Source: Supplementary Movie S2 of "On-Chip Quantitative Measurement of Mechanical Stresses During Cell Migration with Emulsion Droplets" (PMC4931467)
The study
The authors build a chip of parallel PDMS microchannels (14 μm wide, 8 μm high) with soybean oil droplets sparsely distributed in them, let immune-type cells migrate inside, and use droplet shape to measure the mechanical stress exerted by cells.

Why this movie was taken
To compare cells encountering a small droplet (top channel) and a large one that touches the channel walls (bottom channel). The cells are neutrophil-like, DMSO-differentiated HL-60 expressing GFP-actin; no drug treatment is mentioned for this movie. Left: what appears to be the transmitted-light view; right: confocal fluorescence of the same field. Red, oil droplet (Nile Red); green, actin (GFP-actin); blue, nuclei (Hoechst 33342). Live imaging at 37 °C, without added chemoattractant in the standard protocol. The printed clock runs from 0 to 2695 s over 50 frames, about 55 s apart if evenly spaced. Scale bar 40 μm.

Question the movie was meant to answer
How do migrating cells and droplets behave when they meet in a channel, and does this differ with droplet size?

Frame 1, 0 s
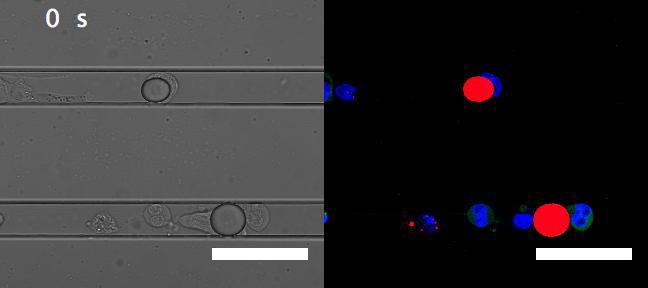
Neutrophil-like HL-60 cells crawl through confined channels by polymerising actin at the front and contracting actomyosin at the rear, and they can do so without a chemoattractant. Here oil droplets stand in their way. Interfacial tension pulls each droplet toward a smooth shape, so a cell that pushes or squeezes unevenly should dent or stretch it, while a droplet that yields as a whole will simply be carried along. Both droplets are wider than the 8 µm channel height, so they are probably already flattened between floor and ceiling. The smaller leaves a gap beside it, whereas the larger spans the channel.

At the start, cells already touch both droplets. In the small-droplet channel, a cell is wrapped around one side, its Hoechst-stained nucleus bent into a crescent against the oil; the droplet is slightly elongated along the channel, which may reflect cell-generated stress. The large droplet, still nearly round, sits between two cells: one broad at the contact with a tapering rear, suggesting polarisation toward the droplet, and one rounded with peripheral GFP-actin and a lobed nucleus. Farther back lies another rounded, GFP-actin-positive cell, and beyond it a granular body with Nile Red specks, possibly a dying cell. Direction of movement cannot yet be judged.

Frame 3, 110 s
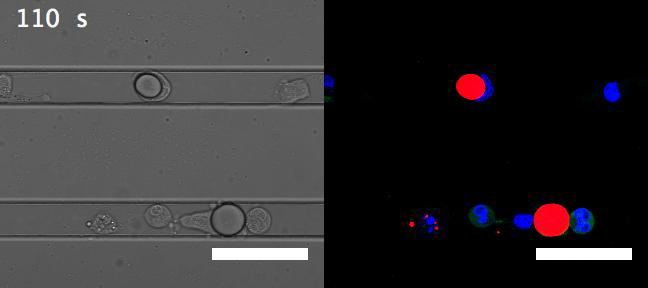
In the small-droplet channel, the wrapped cell is reorganising around the oil while the droplet drifts about 3 µm away from the cell's main contact. Its Hoechst-stained nucleus swings from the channel-ward side to beneath the droplet, then partly back, and the droplet's long axis tilts as it does so. This suggests that the cell probes for a way past while pushing, and that the loosely held droplet yields by moving as well as deforming. Cell push is the likely cause, but channel flow is not excluded. GFP-actin is too faint here to locate protrusions.

A new cell enters behind them and its nucleus advances about 12 µm in 55 s, fast amoeboid crawling toward the droplet. On the far side, another cell moves away, drawing in a long granular rear.

The large droplet stays put and round. The cell beyond it becomes rounder, while the tapered cell keeps its shape without advancing, so polarity alone is not displacing this wall-contacting droplet. A thin GFP-actin process extends from the rounded cell behind toward the tapered rear.

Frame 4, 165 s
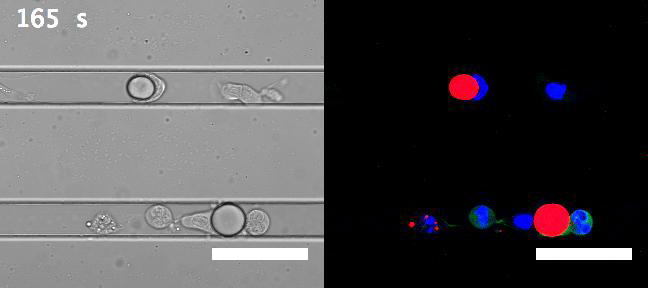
In the small-droplet channel, the cell now travels with its droplet: oil and Hoechst-stained nucleus both shift about 3 µm in 55 s, and the nucleus settles into a smooth crescent cupping the trailing side. That coupled motion supports pushing rather than passing, probably driven by rear contraction and actin growth against the oil, although flow could still contribute. The droplet stays lengthened along the channel by a factor of about 1.2, as at the start, with no new local dent, so the push seems to be shared between steady mild strain and displacement.

The newcomer covers about 24 µm over the same interval, roughly eight times faster, and is closing in from behind. Its nucleus lies in the forward body, while a narrow neck joins a trailing lobe, probably a uropod being pulled along. This difference suggests that the obstacle slows the first cell. Beyond the droplet, the departing cell's nucleus has left view, its tail following.

The large droplet remains stationary and round. GFP-actin looks stronger in the rounded cell beyond it, but it brightens similarly in the other rounded cell while the transmitted view brightens too, so this frame gives no evidence of actin recruitment.

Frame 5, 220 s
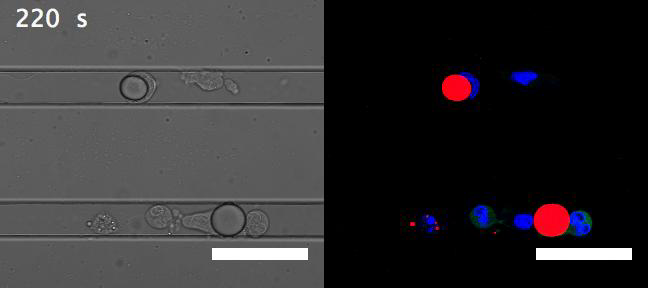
The cell behind the small droplet keeps carrying it along the channel, as oil and Hoechst-stained nucleus advance together another 3 µm or so, about the same pace as before. Such steady joint travel fits sustained pushing, though flow remains possible. The nucleus shifts toward one side wall and thins into an oblique crescent, so the cell is probably loading the droplet off-centre or probing the gap beside it. The droplet's elongation eases slightly, from about 1.2 to 1.15, while its pace holds, so travel does not depend on building up more strain.

The newcomer still gains on them, but its nucleus advances only about 12 µm, half the previous step. Its body now hugs one wall, with the nucleus flattened into a wedge and the uropod-like lobe trailing. About 10 µm still separates it from the pair, so contact cannot explain the slowing; uneven amoeboid crawling probably does.

The large droplet and its neighbours hold position. GFP-actin in the rounded cells is back at its usual level, as expected if the brief rise was an exposure change.

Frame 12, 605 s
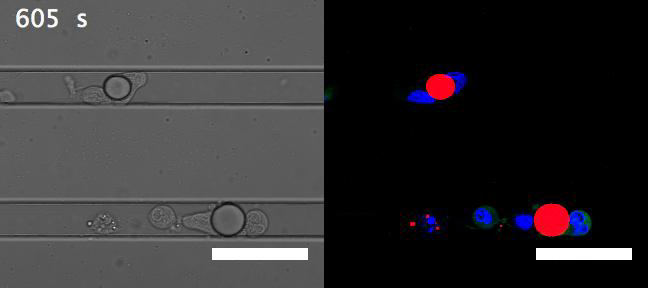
The newcomer has solved the obstacle by squeezing past it. Its Hoechst-stained nucleus covers about 22 µm to reach the pair by 275 s, flattens between oil and side wall by 330 s, and is clear of the droplet by 385 s, while its body still trails beside the oil. The small droplet shifts only slightly toward the opposite wall, then recentres, with no clear lasting dent. A soft, deformable nucleus and a movable droplet probably make this narrow gap passable.

The cell then stalls and reverses: its nucleus returns about 10 µm between 550 and 605 s, wedging against the droplet's far side along the opposite wall. This suggests repolarisation, and argues against flow simply carrying cells.

The first cell stays behind the oil. Their joint travel continues for about 6 µm until 330 s, then nearly stops, before the newcomer turns back; its return therefore cannot explain the stall. Another GFP-actin-positive cell edge appears farther ahead.

The large droplet remains immobile and round. Faint GFP-actin at its wall-side corner may be a thin probing protrusion.

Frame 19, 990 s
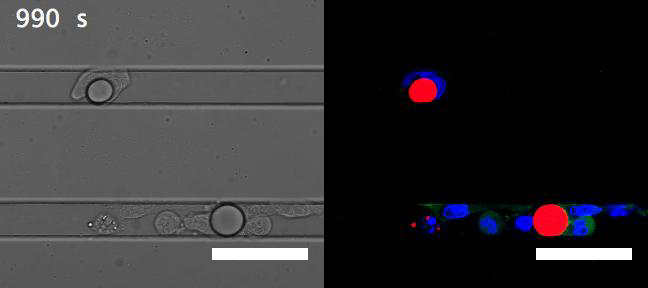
The large droplet proves passable even though it touches the walls, but it yields as the cell goes by. A cell enters at 660 s, led by GFP-actin, reaches the droplet by 770 s and has its nucleus beyond it by 880 s. While the flattened nucleus lies between oil and wall at 825 s, the droplet lengthens along the channel to an aspect ratio near 1.2, from about 1.06 at rest, and is nearly round again by 935 s; it shifts less than 1 µm. The cell covers about 27 µm in those 110 s, comparable to its pace before and after, so passage costs little time. Spanning the width is not sealing, and a rounded cross-section probably leaves gaps at the rectangular channel's corners. The passing cell hugs one wall, has GFP-actin at its front, and nudges the rounded neighbour aside. Two more cells follow from the same side.

At the small droplet, the newcomer squeezes back between oil and wall, reaches the rear by 715 s, then reverses and is probably the cell passing forward again by 880 s. Such repeated repolarisation argues for active crawling. The droplet resumes travel, about 8 µm by 880 s, then halts as this cell cups its front. By 990 s the cells press it against the opposite wall.

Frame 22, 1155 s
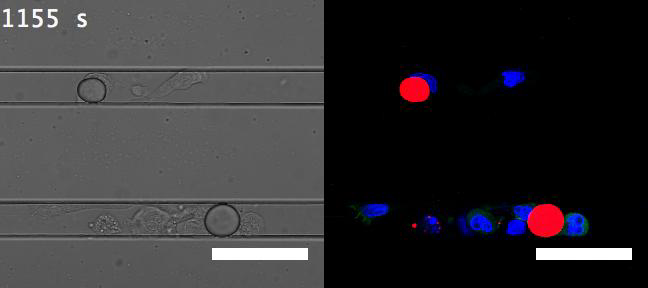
The large droplet is loaded again, this time by two cells in succession. As the two followers squeeze past, it lengthens by up to roughly a tenth along the channel and narrows across it, most clearly at 1045 and 1100 s, then largely rounds up by 1155 s. It also shifts about 2 µm in the cells' direction of travel. Cells wedged between oil and wall probably compress it from the side, and interfacial tension restores it. One Hoechst-stained nucleus has cleared the droplet by 1100 s and a second apparently by 1155 s, although overlapping cells make tracking uncertain. The leader crawls on along the wall at about 11 µm per 55 s, GFP-actin in its pointed front.

At the small droplet, one cell, probably the newcomer, breaks away toward where it came from at a similar speed, stretching a thin neck to a uropod-like bulb. The remaining nucleus cups the trailing side, and the droplet resumes its original course, about 3 µm, consistent with relief of opposing pushes. Opposite motions of cell and droplet argue against bulk flow.

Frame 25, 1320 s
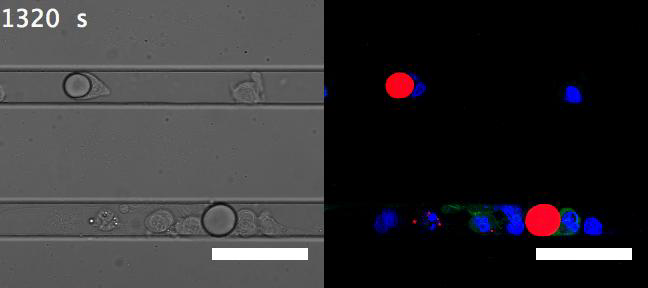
[clock 1320 s] With its rival gone, the cell behind the small droplet drives it steadily, about 2 µm per 55 s. The droplet recentres and becomes slightly rounder, while the Hoechst-stained nucleus moves from its side to its rear and the cell tapers behind. This supports the idea that opposing, off-centre pushes had held the droplet back; axial pushing now mainly displaces it. The cell that broke away covers about 18 then 10 µm, crosses to the opposite wall, then rounds up and drifts back slightly, perhaps repolarising. Another nucleus appears ahead of the droplet.

The large droplet stays nearly round and moves only about 1 µm, despite cells on both sides. The leader crawls out of view. One follower apparently stretches its nucleus along the wall to slip past the granular body, then advances roughly 30 µm in 55 s. Behind it, GFP-actin streaks extend along the other wall, probably a new leading protrusion. A newcomer approaches the droplet from the rear, about 18 µm in 55 s.

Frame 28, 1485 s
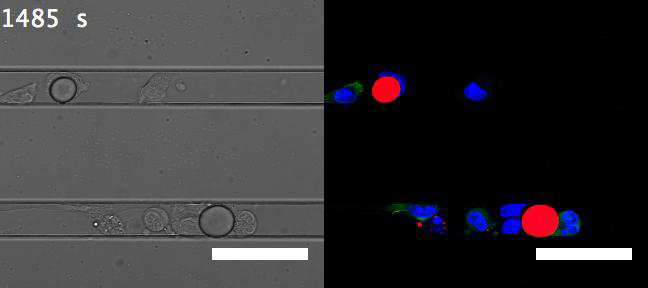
The newcomer at the large droplet crosses it quickly: it reaches the rounded GFP-actin-positive cell behind the droplet and squeezes past by 1430 s, displacing it briefly. Its flattened nucleus lies between oil and wall then, and probably is the one beyond the droplet by 1485 s, a 20 µm step. The droplet shifts only about 1 µm and stays nearly round, so deformation of the cell again does most of the work. Farther along, another cell slides past a rounded neighbour with GFP-actin along the wall ahead, its nucleus advancing about 23 µm in the final 55 s, supporting the earlier reading of the streaks as a leading protrusion.

At the small droplet, the breakaway cell has repolarised, returning in accelerating steps of roughly 4, 15 and 22 µm. The pushing cell still drives the oil about 6 µm, but by 1485 s its nucleus curves alongside, forcing the droplet toward the opposite wall, perhaps a new attempt to pass. Ahead, another cell approaches with GFP-actin at its droplet-facing tip, so opposing loads may soon return.

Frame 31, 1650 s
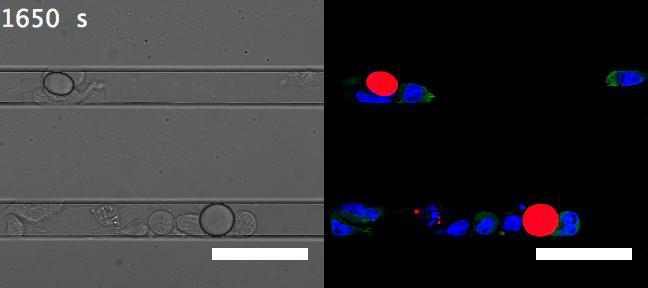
The small droplet now bears its clearest uneven load. The oncoming cell's GFP-actin reaches between oil and wall by 1540 s, and by 1595 s its nucleus has probably squeezed past while its tail still trails on the other side. The breakaway cell also reaches the cluster by then. Squeezed from several sides, the droplet advances only about 2 µm in 165 s, shifts toward one wall and stretches slightly obliquely, to an aspect ratio of about 1.2 at 1595 s and 1.35 at 1650 s. A flattened nucleus wedged along the opposite wall marks the likely load. This tempers the earlier view that this droplet yields mainly by moving: when opposing cells block travel, it deforms. One cell now leaves, GFP-actin at its tip, probably the oncoming one, though identities blur in the cluster. A newcomer approaches from behind.

The large droplet stays fixed and round. A cell that crossed it passes the rounded neighbour, nudging that cell about 4 µm back, then slows. Farther ahead, a crawler also slows on meeting an oncoming cell.

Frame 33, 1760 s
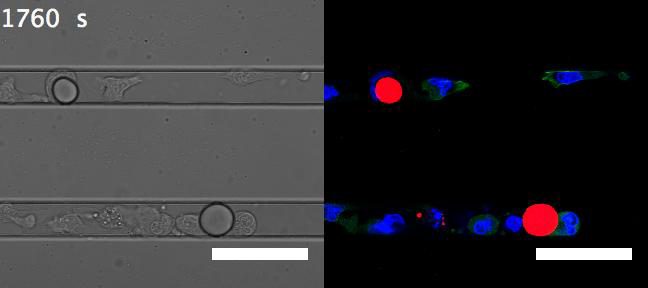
Unloading lets the small droplet round up, and its travel reverses. By 1705 s one Hoechst-stained nucleus has left the cluster, now about 20 µm ahead in the original direction of travel; the oblique stretch eases from about 1.35 to just under 1.25, and the droplet is nearly round, about 1.1, by 1760 s. This recovery supports cell compression as the cause of the earlier stretch, with interfacial tension restoring shape. The remaining nucleus swings to a crescent over the former front and opposite wall, and the oil shifts about 3 µm backward and toward the free wall, probably pushed by this cell.

Behind it, the departing cell speeds from about 4 to 8 µm per 55 s. The newcomer approaches it steadily at 11–13 µm per 55 s, GFP-actin at its front and a uropod-like bulb trailing on a thin neck.

The large droplet stays fixed and round. Beyond it, a cell passes the granular body in a 20 µm step, while two others slide past each other along opposite walls; overlap then blurs identities.

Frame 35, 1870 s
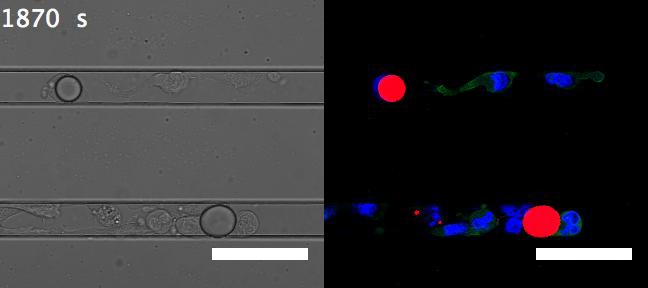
The cell at the small droplet's former front now works against it alone. Its Hoechst-stained nucleus settles from an oblique wrap into a crescent there, and the oil drifts backward only about 1 µm while recentring. The droplet stays round, so this weak, more axial load is probably taken up by movement.

The departing cell accelerates, its nucleus covering about 10 then 14 µm, while its GFP-actin-positive rear lags near the droplet and draws out into a cell over 30 µm long. Its rear probably releases more slowly than its front advances. The newcomer's nucleus advances about 9 µm, then falls back 4 µm as its leading edge withdraws, though its uropod-like bulb still moves forward. The two remain about 12 µm apart, so visible contact cannot explain this shortening; it may be spontaneous repolarisation.

The large droplet takes load from a new side. A nucleus slides past the rounded cell beyond it and reaches the far face, about 9 µm in 55 s, apparently starting an approach opposite to earlier crossings; as it wedges in, the droplet lengthens to about 1.15 along the channel, from about 1.06, while moving less than 1 µm. Another nucleus probably follows past the granular body.

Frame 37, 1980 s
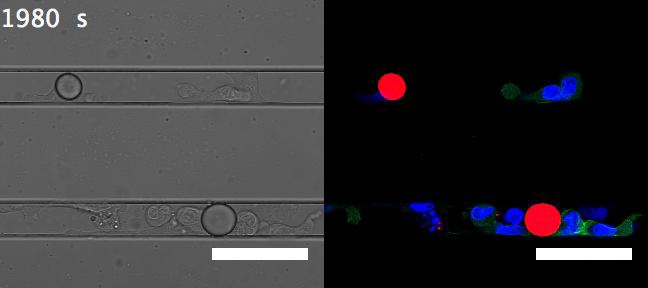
Cell traffic now crosses the large droplet in the opposite direction. The cell that reached its far face lies flattened between oil and wall at 1925 s, and its Hoechst-stained nucleus is probably the one beyond the oil by 1980 s, about 34 µm in 110 s. The droplet hardly shifts, but its lengthening peaks near 1.2 while the nucleus is alongside and falls back to about 1.06 as the cell clears it, as in the crossings the other way. Two more cells follow in steps of 10–14 µm, one stretching its nucleus past the granular body. Meanwhile a newcomer advances about 16 µm along the opposite wall, GFP-actin concentrated where it meets the rounded cell. Opposing movements argue for active crawling.

The small droplet stops and stays round. Its remaining cell slips its nucleus beneath the oil, then draws it back along the wall, probably an aborted squeeze. Behind them, the oncoming cell withdraws another 7 µm before the departing cell meets it. The departing cell's long rear shortens, apparently gathering into a nucleus-free bulb.

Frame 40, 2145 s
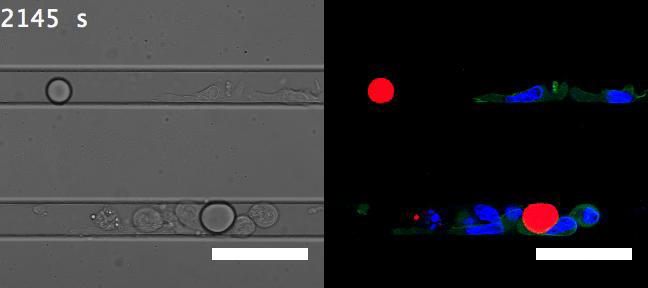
At the large droplet, a squeezing cell now loads the oil more strongly. The newcomer reaches the rounded cell by 2035 s, displacing it roughly 8 µm, then wedges its Hoechst-stained nucleus between oil and wall in the original crossing direction. GFP-actin reaches the other side of the droplet by 2090 s, probably its leading edge, while the nucleus lags. The droplet's confocal section lengthens to nearly 1.2 by 2145 s and flattens beside that nucleus, though its transmitted outline stays rounder. Across the droplet, an arriving cell stalls in a crowd, and another nucleus retreats, perhaps repolarising.

The small droplet's last cell pulls away, its nucleus about 10 µm farther off by 2035 s, yet the round droplet then drifts about 5 µm the same way. Thin strands, probably a retraction fibre or stretched rear, appear to join this cell to the oil at 2035 and 2090 s, so it may be towing the droplet. Fluid displaced by moving cells, or channel flow, may also contribute, so earlier slow drift cannot be attributed to pushing alone. Behind it, the two cells overlap, then separate with GFP-actin-tipped fronts pointing apart; they probably slid past each other, although mutual reversal remains possible.

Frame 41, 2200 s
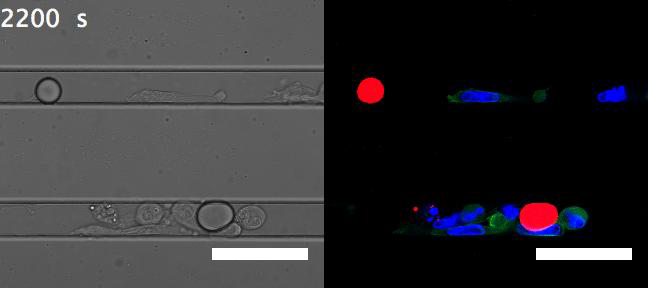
The squeezing cell now strains the large droplet more than any earlier passage did. Its Hoechst-stained nucleus moves about 10 µm in the original crossing direction and thins into a band between oil and wall. Directly above it the oil flattens, stretching along the channel to an aspect ratio near 1.35 in confocal and about 1.3 in transmitted light. The oil shifts less than 1 µm, probably because wall contact and the crowd beyond resist movement, so both nucleus and droplet deform. GFP-actin brightens just past the droplet, perhaps at the emerging front, though a neighbour could own it. The rounded cell behind moves about 7 µm back toward the oil, occupying vacated space.

At the small droplet, the returning cell's nucleus advances about 19 µm behind a GFP-actin-rich front, stretching a thin neck to its uropod-like bulb. The round droplet drifts 4 µm ahead of it across a visible gap of about 27 µm, so this cell is not pushing it directly. A faint thread-like speck persists along the wall at the droplet's leading base, so towing by the departed cell remains possible beside fluid displacement and channel flow.

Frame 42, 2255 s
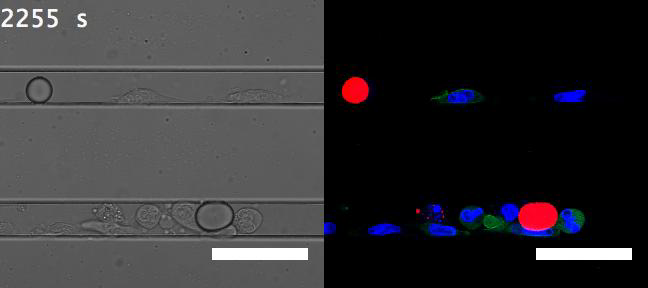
The squeezing cell keeps the large droplet under load. Its Hoechst-stained nucleus advances only about 2–3 µm, against 10 µm before, and remains a thin band between oil and wall. The oil stays stretched, at about 1.4 in confocal and 1.3 in transmitted light, so compression persists while the nucleus, probably the limiting part, barely progresses. GFP-actin beyond the droplet outlines a small rounded body without a visible nucleus, just ahead of that band. It could be the cell's front, already through while the nucleus lags, or a neighbour's bulb; a single optical section cannot show whether they join. The crowd ahead loosens as at least one nucleus moves off along the wall, although overlap obscures which.

At the small droplet, the following cell draws in its long rear, shortening from roughly 38 to 22 µm while its nucleus and GFP-actin-rich tip advance about 7 µm. The droplet moves 4–6 µm with the 26 µm gap nearly unchanged, which fits displaced fluid, flow, or a pull from the cell ahead outside view. Another nucleus follows, covering about 17 µm; such unequal speeds mean uniform flow alone cannot explain the motion.

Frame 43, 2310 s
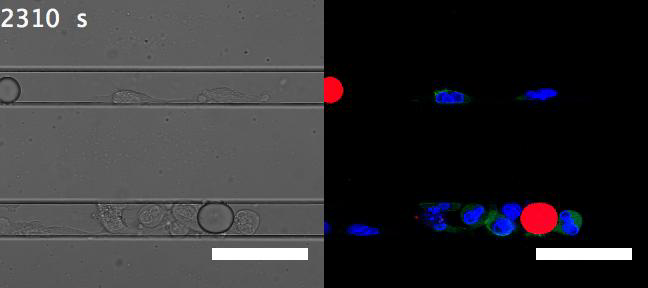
The squeezing cell gets free of the large droplet, and the oil begins to spring back. Its Hoechst-stained nucleus, probably the one now just beyond the droplet, moves about 14 µm and rounds up from a thin band, while droplet elongation falls from above 1.3 to about 1.2 in both views, still short of its resting 1.06. This recovery supports nuclear compression as the load and interfacial tension as the restoring force. The nucleus now lies within bright GFP-actin where the nucleus-free body stood, so that body was probably the cell's front, which got through before the nucleus.

At the granular body, Hoechst signal and thin GFP-actin processes now lie along both walls, suggesting that a passing cell is wrapped around it, though two overlapping cells are possible.

The small droplet speeds up to 10–13 µm, leaving the nearest cell behind: that nucleus advances only 5 µm and the gap widens to about 38 µm. Fluid displaced by this cell alone therefore seems insufficient, favouring channel flow or a pull or flow produced by cells outside view. The trailing nucleus gains about 12 µm.

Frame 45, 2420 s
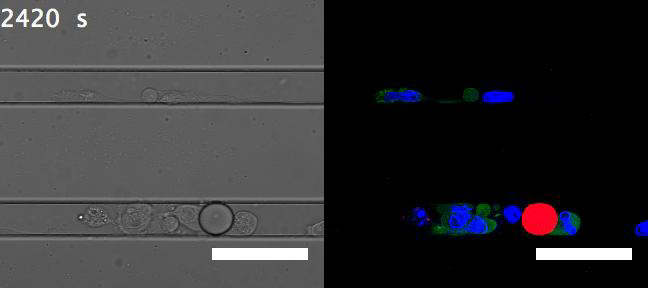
The squeezing cell, now clear of the large droplet, crawls into the crowd beyond. Its Hoechst-stained nucleus, probably the lower of the two beside the oil, moves about 8 µm by 2365 s, then only 2 µm. A GFP-actin-positive tail ending in a nucleus-free bulb trails along the wall, then is apparently drawn in. With the load gone, the droplet nearly rounds up, although another nucleus still rests against it. From the other side, a nucleus stretches along the wall past the granular body, which moves back about 6 µm, probably shoved by the cells. The opposing cells jam together, which would explain the slowing. A new nucleus enters behind the rounded cell.

The small droplet slows to about 3 µm, then leaves view, so a steady flow seems unlikely. The nearest nucleus advances 3, then 16 µm. The trailing nucleus keeps 8–10 µm steps, while a rounded GFP-actin bulb swells ahead of it, perhaps its bleb-like front or the leading cell's uropod.

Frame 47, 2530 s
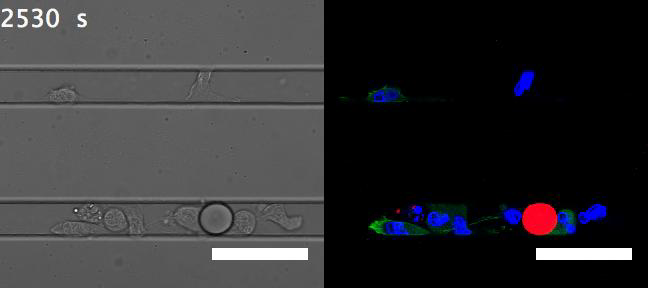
The jam beyond the large droplet loosens as a cell slips out along one wall. GFP-actin concentrates at its leading edge, and its Hoechst-stained nucleus stretches, then is beside the granular body by 2530 s, shortened again. The move covers about 15–20 µm in the final 55 s; this may be the former squeezing cell, but overlapping nuclei at 2475 s blur identities. Another nucleus remains behind it, joined to thin GFP-actin strands reaching toward the droplet, either protrusions or retraction fibres. The droplet stays round and fixed, so the cell resting against it exerts little visible load. Behind the rounded cell, the newcomer advances about 13, then 8 µm.

In the now droplet-free channel, the leader moves about 6 µm, then pauses and compacts. The trailing cell reverses by roughly 5 and 7 µm and swings obliquely across the channel, probably repolarising. The GFP-actin bulb shrinks, moves toward the leader and disappears while this cell retreats; it was therefore probably the leader's uropod rather than the follower's front.

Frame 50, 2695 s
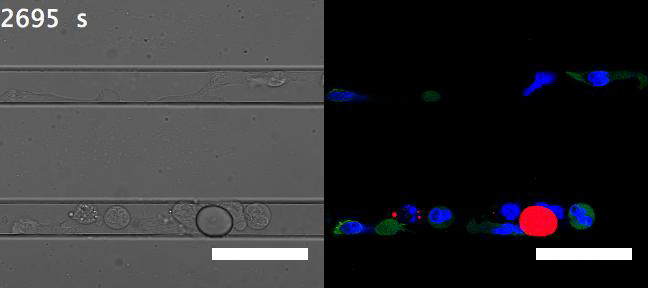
Opposing cells now load the large droplet together. The newcomer slips beneath the rounded cell by 2585 s, pushing it about 6 µm away from the oil, and a Hoechst-stained nucleus, probably the newcomer's, is wedged between droplet and opposite wall by 2695 s. Meanwhile a cell from the jam repolarises and returns in steps of about 12 and 6 µm, trailing a GFP-actin-positive bulb, until its nucleus presses the far side. Squeezed diagonally, the droplet lengthens to about 1.2 and shifts about 1 µm sideways, with little net travel. The cell beside the granular body stalls, then advances about 12 µm, stretching away from its nucleus-free rear.

In the other channel, the leader's nucleus creeps, then advances about 14 µm while its bulb lags some 37 µm behind, supporting the uropod reading. The trailing cell retreats about 11 µm, then turns forward as another cell approaches with GFP-actin at its tip.

Overall, the small droplet mostly moves, held at a mild 1.1–1.2 stretch for much of the time that cells cup it and deforming most when they oppose one another; the large one stays, deforming to about 1.2 or more in several passages.

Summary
Neutrophil-like cells crawl without added chemoattractant, often with GFP-actin at the front and a uropod-like bulb behind, and reverse repeatedly. Where they meet oil, the load is shared among cell deformation, droplet displacement and droplet strain, which interfacial tension reverses.

The small droplet travelled with a nucleus cupping its rear and a mild stretch of about 1.2 (165–220 s), while another cell squeezed past (330–385 s). Opposing cells halted it and pressed it against a wall (about 990 s). When crowded it stretched to 1.2 at 1595 s and about 1.35 at 1650 s, then rounded to about 1.1 by 1760 s. After its last cell pulled away (2035 s), it kept drifting and left view by 2420 s.

The large droplet shifted only about 5 µm overall. Cells first passed it by 880 s, in both directions by 1980 s. It rests near 1.06 and rose to about 1.2 during passages at 825, 1045–1100 and 1925 s. One slow passage stretched it to about 1.3–1.4 (2200–2255 s); it relaxed to 1.2 at 2310 s and to rest by 2420 s. Opposing cells loaded it again, to about 1.2, at 2695 s.

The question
The movie answers this partly. Cells pass both droplets by flattening body and nucleus into gaps beside the oil, so wall contact does not seal the channel (small, 330–385 s; large, 770–880 s). The small droplet mainly moves, and deforms most when cells oppose one another (1650 s). The large one largely stays and deforms transiently in several passages, most strongly at 2200–2255 s, though one quick crossing (1430–1485 s) barely strained it. In companion Movie S1, another channel-spanning droplet also moves only about 2 µm in an hour while cells pass. Size therefore seems to shift the balance between displacement and deformation. With one small droplet, different cell traffic and a drift of unclear cause after 2035 s, neither size as the cause nor cell pushing as the sole driver is established. Aspect ratio alone does not give stress.

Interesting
1. The nucleus may limit passage. The large droplet stayed stretched while a thin nucleus barely advanced (2200–2255 s), then recoiled as it cleared; GFP-actin ahead of it was probably the front, already through. Moderate confidence, from one slow event. Lamin A/C overexpression slows HL-60 passage through 3 and 8 µm pores (PMC6288403). In companion Movie S3, with ROCK blocked by Y-27632, nuclei wedge beside a large droplet but none clears it in 43 min, which hints that contractility drives the nucleus through, though that is a single recording. Compare lamin A-overexpressing cells, Y-27632 and enucleated cytoplasts, with three-dimensional imaging of nucleus and droplet.

2. The small droplet drifted 3–13 µm per 55 s with no cell body against it (2090–2365 s), outpacing the nearest cell at 2310 s. The drift is clear; its cause is not. Thin strands appear to join the departing cell to the oil at 2035 and 2090 s, so the cell may tow it through its trailing rear. Channel flow or displaced fluid could also contribute; neutrophils push fluid ahead of them mainly in the smallest channels (PMC7220926), and this one is wider. Track tracer beads, label membranes, cut the strand with a laser and include droplets in cell-free channels.

3. Cells reverse before visible contact (1870 s, a 12 µm gap) as well as near obstacles. This could be spontaneous polarity switching, which in HL-60 cells is easier when polarity is weak and is resisted by rear myosin II (PMC8595366), or cell-to-cell signalling such as the leukotriene B4 relay known in neutrophils (PMC8262914). The reversals are clear; the mechanism is a guess. Measure reversal rates in isolated cells, with and without BLT1 block, using myosin and Rac reporters.

